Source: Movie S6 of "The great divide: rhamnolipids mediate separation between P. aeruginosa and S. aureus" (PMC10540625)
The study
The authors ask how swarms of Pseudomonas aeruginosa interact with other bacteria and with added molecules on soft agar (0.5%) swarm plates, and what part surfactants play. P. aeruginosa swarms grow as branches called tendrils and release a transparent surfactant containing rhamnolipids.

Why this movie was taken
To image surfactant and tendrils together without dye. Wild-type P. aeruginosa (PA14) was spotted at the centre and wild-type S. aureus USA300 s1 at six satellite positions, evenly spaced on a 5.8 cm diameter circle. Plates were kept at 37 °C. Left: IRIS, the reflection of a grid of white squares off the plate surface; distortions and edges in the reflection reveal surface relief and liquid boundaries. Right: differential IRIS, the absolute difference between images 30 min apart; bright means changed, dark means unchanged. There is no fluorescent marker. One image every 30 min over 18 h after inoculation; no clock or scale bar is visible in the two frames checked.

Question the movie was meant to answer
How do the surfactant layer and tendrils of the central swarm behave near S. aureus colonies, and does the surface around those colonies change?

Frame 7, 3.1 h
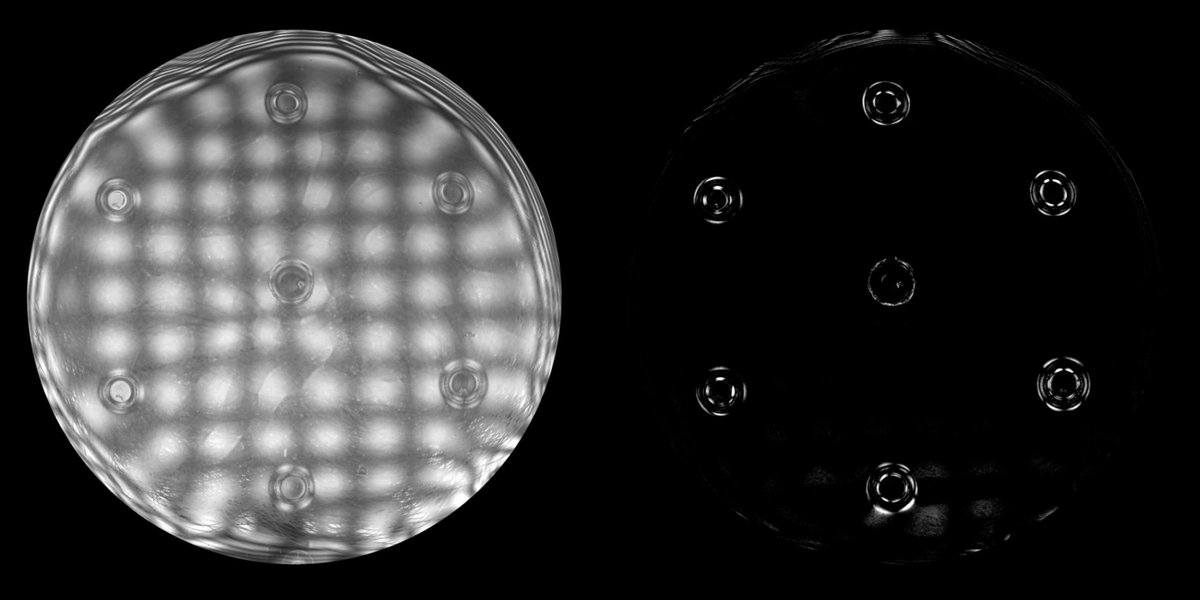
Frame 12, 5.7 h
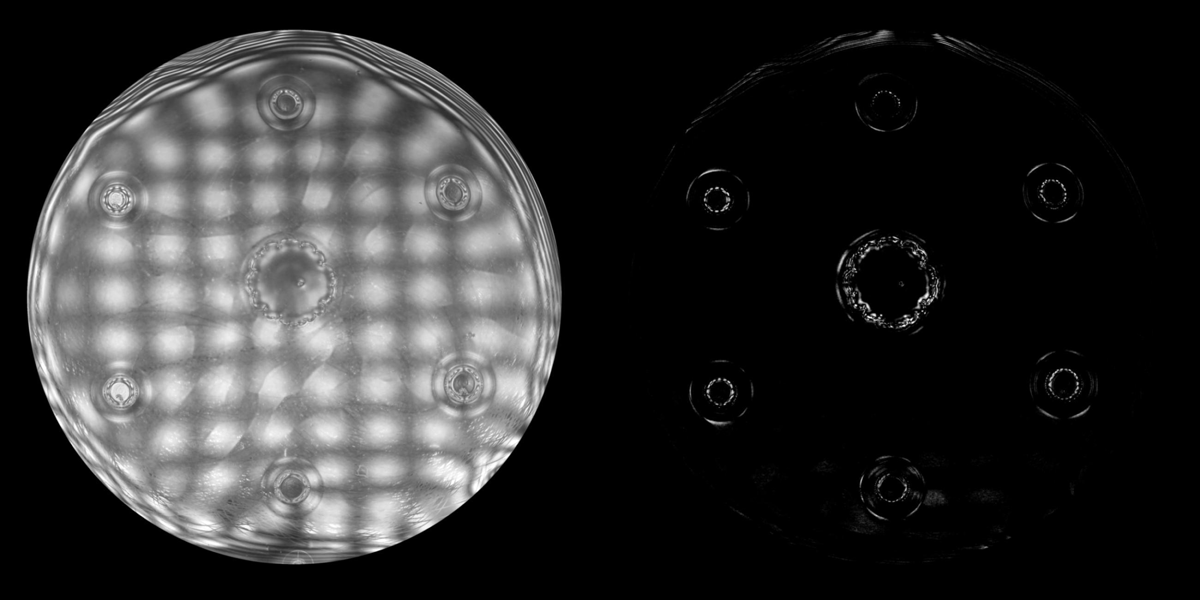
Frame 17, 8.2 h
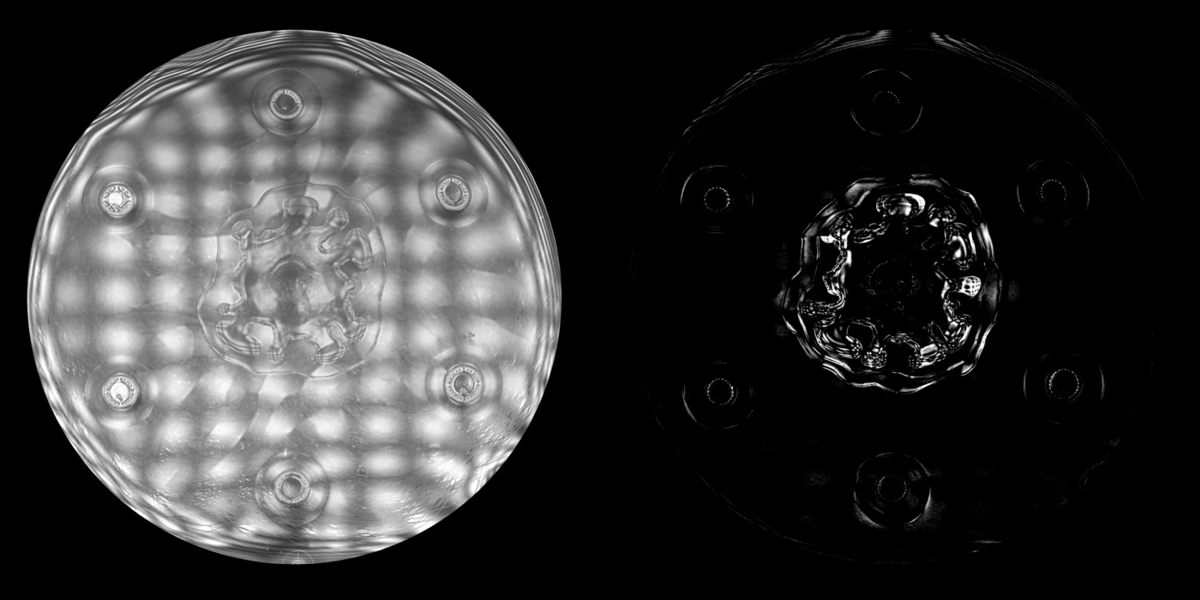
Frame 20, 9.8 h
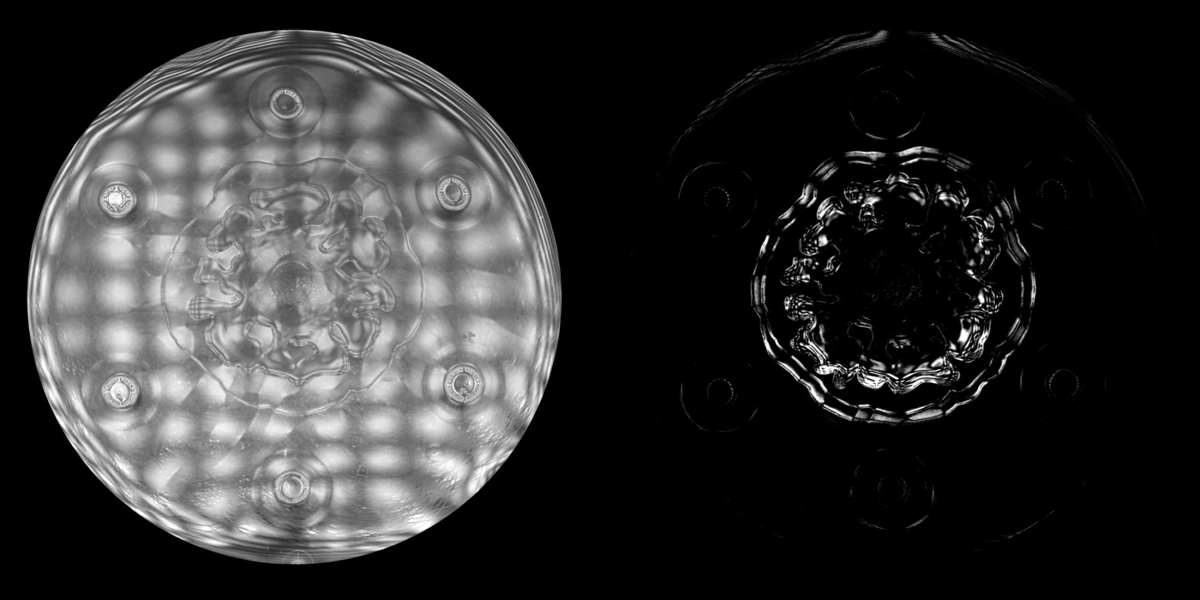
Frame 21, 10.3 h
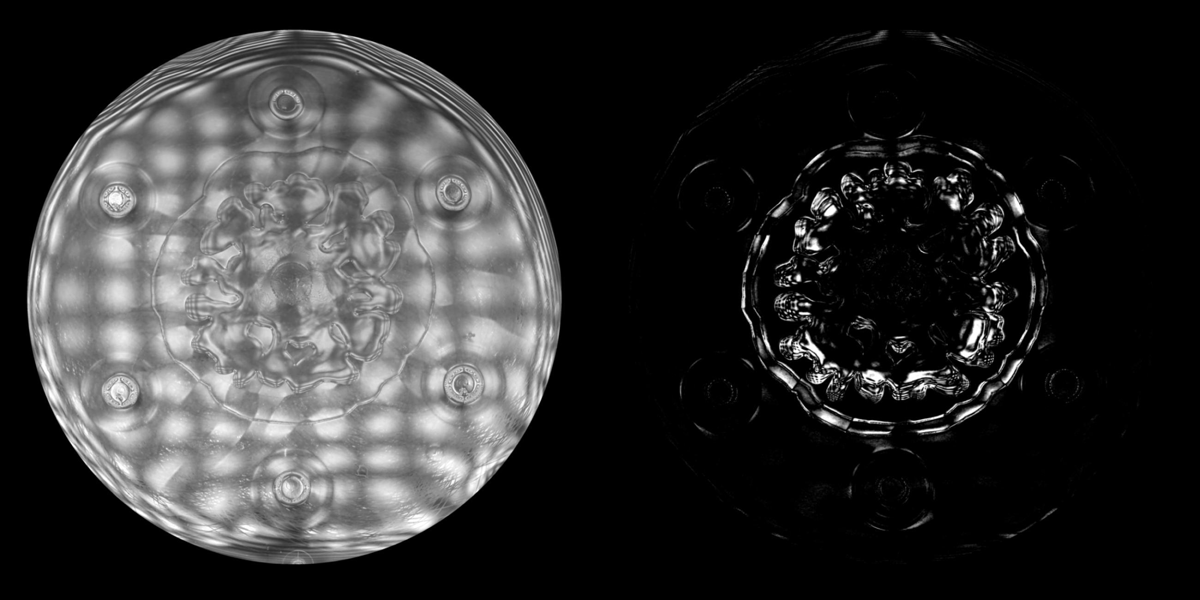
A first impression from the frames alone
The S. aureus ring grows roughly as the square root of time since inoculation, as a diffusing solute or gel water flow would. Seen, from coarse diameters in my notes: about 5 mm at 1.5 h, 7 at 3.1 h, 10 at 5.7 h, 11 at 8.2 h and 12 at 9.8 h. Radius squared over time stays near 4 mm2/h. If r2 = 4Dt, D is about 1 mm2/h, or 3e-10 m2/s, the order expected for small solutes in agar. A clock starting at spotting needs no growth or agr switch and favours drop solutes, metabolites or osmotic water redistribution, or preformed PSMs. PA14's weaker ring before swarming fits a shared spot effect. This ring and the later film barrier could therefore have different causes.

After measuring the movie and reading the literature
S. aureus ring growth only mimics diffusion
The ring around each of six Staphylococcus colonies widens roughly as the square root of time since spotting, but a solute front leaving the drop edge at time zero does not fit, and six antibiotic-treated Pseudomonas drops and six cell-free drops made no lasting ring; the cause is untested because no killed Staphylococcus was filmed.

What is missing comes first: nobody filmed killed or washed S. aureus, sterile medium, or agr/psm mutants over time with this method. The cause of the ring is therefore untested here.

Each of the six S. aureus colonies is circled by a ring that moves out over bare agar before the P. aeruginosa swarm arrives. The first reader saw its radius follow the square root of time since spotting. That is right as a description. Radius goes from 3.4 mm at 3.1 h to 4.5 mm at 5.7 h and 6.2 mm at 10.8 h; exponents are 0.46-0.55 in the five colonies that could be fitted. It is not unique: a saturating exponential fits the mean better, and the ring's outer edge gives 0.42.

The diffusion reading does not follow. A solute front would leave the edge of a drop about 2-2.6 mm in radius and move fastest first. That model misses by 0.43-0.60 mm in five of five colonies. The bare law fits only by starting at a point inside the drop. In close-up the outer line rests at the drop edge in frames 2-4 and then widens. The start lies at roughly 1-2 h; drop soaking hides anything finer. The sharp change just outside the drop at about 2-2.6 h is no help, because the bare law predicts nearly the same arrival.

Other drops argue against a shared spot effect. Tobramycin-treated PA14 made no lasting ring at 0 of 6 spots and PQS or vehicle at 0 of 6. These are other species or cell-free and on other plates. Live rhamnolipid-free PA14 does expand at 6 of 6 spots, but this is the rim of its own dome, so I do not count it. The PA14 centre ring is at 4.4 mm by 0.5 h, so it runs on another clock.

The source paper already reports the ring as a fluidic boundary moving outward during growth, from this movie and Fig 7C. It also shows that cell-free lung surfactant makes expanding boundaries, which keeps carried-over PSMs possible, since overnight cultures contain them. Earlier work saw S. aureus draw water from agar within 1-2.5 h, with little escaping an agr mutant. Live-cell fluid recruitment is my best guess at about 60%; PSM carry-over about 25%; diffusion clocked from spotting about 12%.

What is new is small: a measured curve for one plate and the warning that its square-root form does not identify diffusion.

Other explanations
1) Solute or osmotic diffusion clocked from spotting: bare sqrt fits (0.49), but needs a point source inside a 2-2.6 mm drop; the finite-drop version fails 5 of 5. 0 of 12 lasting rings around other drops speaks against a generic effect, not against an S. aureus solute. About 12%. 2) Preformed PSMs carried in the overnight culture: PSMs are abundant on cells and in overnight cultures, S. aureus was grown in LB overnight with no wash in the passage read, and cell-free lung surfactant and oleic or linoleic acid make expanding boundaries. A short delay until the drop soaks in would fit. Not excluded; about 25%. 3) New PSMs after agr onset: psm reporter on by about 3 h, after this ring is already moving; could drive later spread; overlaps with the best explanation. 4) Generic drop relaxation or gel swelling: early change in S3/S5 fades by about 4 h; under 5%. 5) Imaging artefact: concentric in 6 of 6, in raw frames, and in an independent plate in Fig 7C; under 2%.

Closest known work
PMC10540625 (opened, source) is nearest: same ring, same movie, same idea of outward fluid; left over are the radius-time curve, its non-unique sqrt shape and the failure of the finite-drop diffusion model. PMC4850448 (opened): S. aureus extracts water within 1-2.5 h, PSM/agr lets it escape; differs in softer agarose, moving cells, no IRIS, no ring radius. PMC5056675 (opened in passages): PSMs already in overnight cultures; supports the carry-over rival. PMC10327653 (opened in passages): IRIS kinetics of the P. aeruginosa surfactant edge only. PMC7026375 (abstract only): water accumulation and spreading.

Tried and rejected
Withdrawn after checking: delta-rhlAB (S4) as a repeat; close-ups show the boundary is the rim of its fluid dome, with no separate ring, and the paper reports no surfactant boundary for this strain (Fig S6B). Withdrawn: the sharp annulus jump at 2 h as proof of a lag, since bare sqrt predicts nearly the same arrival. Curve fits with free start, free exponent, line and exponential cannot date the start. Tracker paths in S3/S5 (contrast 1.2-1.8 against 2.4-8.4 in S6) are not rings; S4 at 5.5-7.9 shows the tracker finds a moving edge on another plate. S5 spot 5 (5 mM PQS) changes at frames 6-8 coincide with flicker frames. PA14 centre ring: already 4.4 mm by 0.5 h and 5.5 mm by 2 h, so not the S. aureus clock; weak and variable in other movies, cause not pursued.

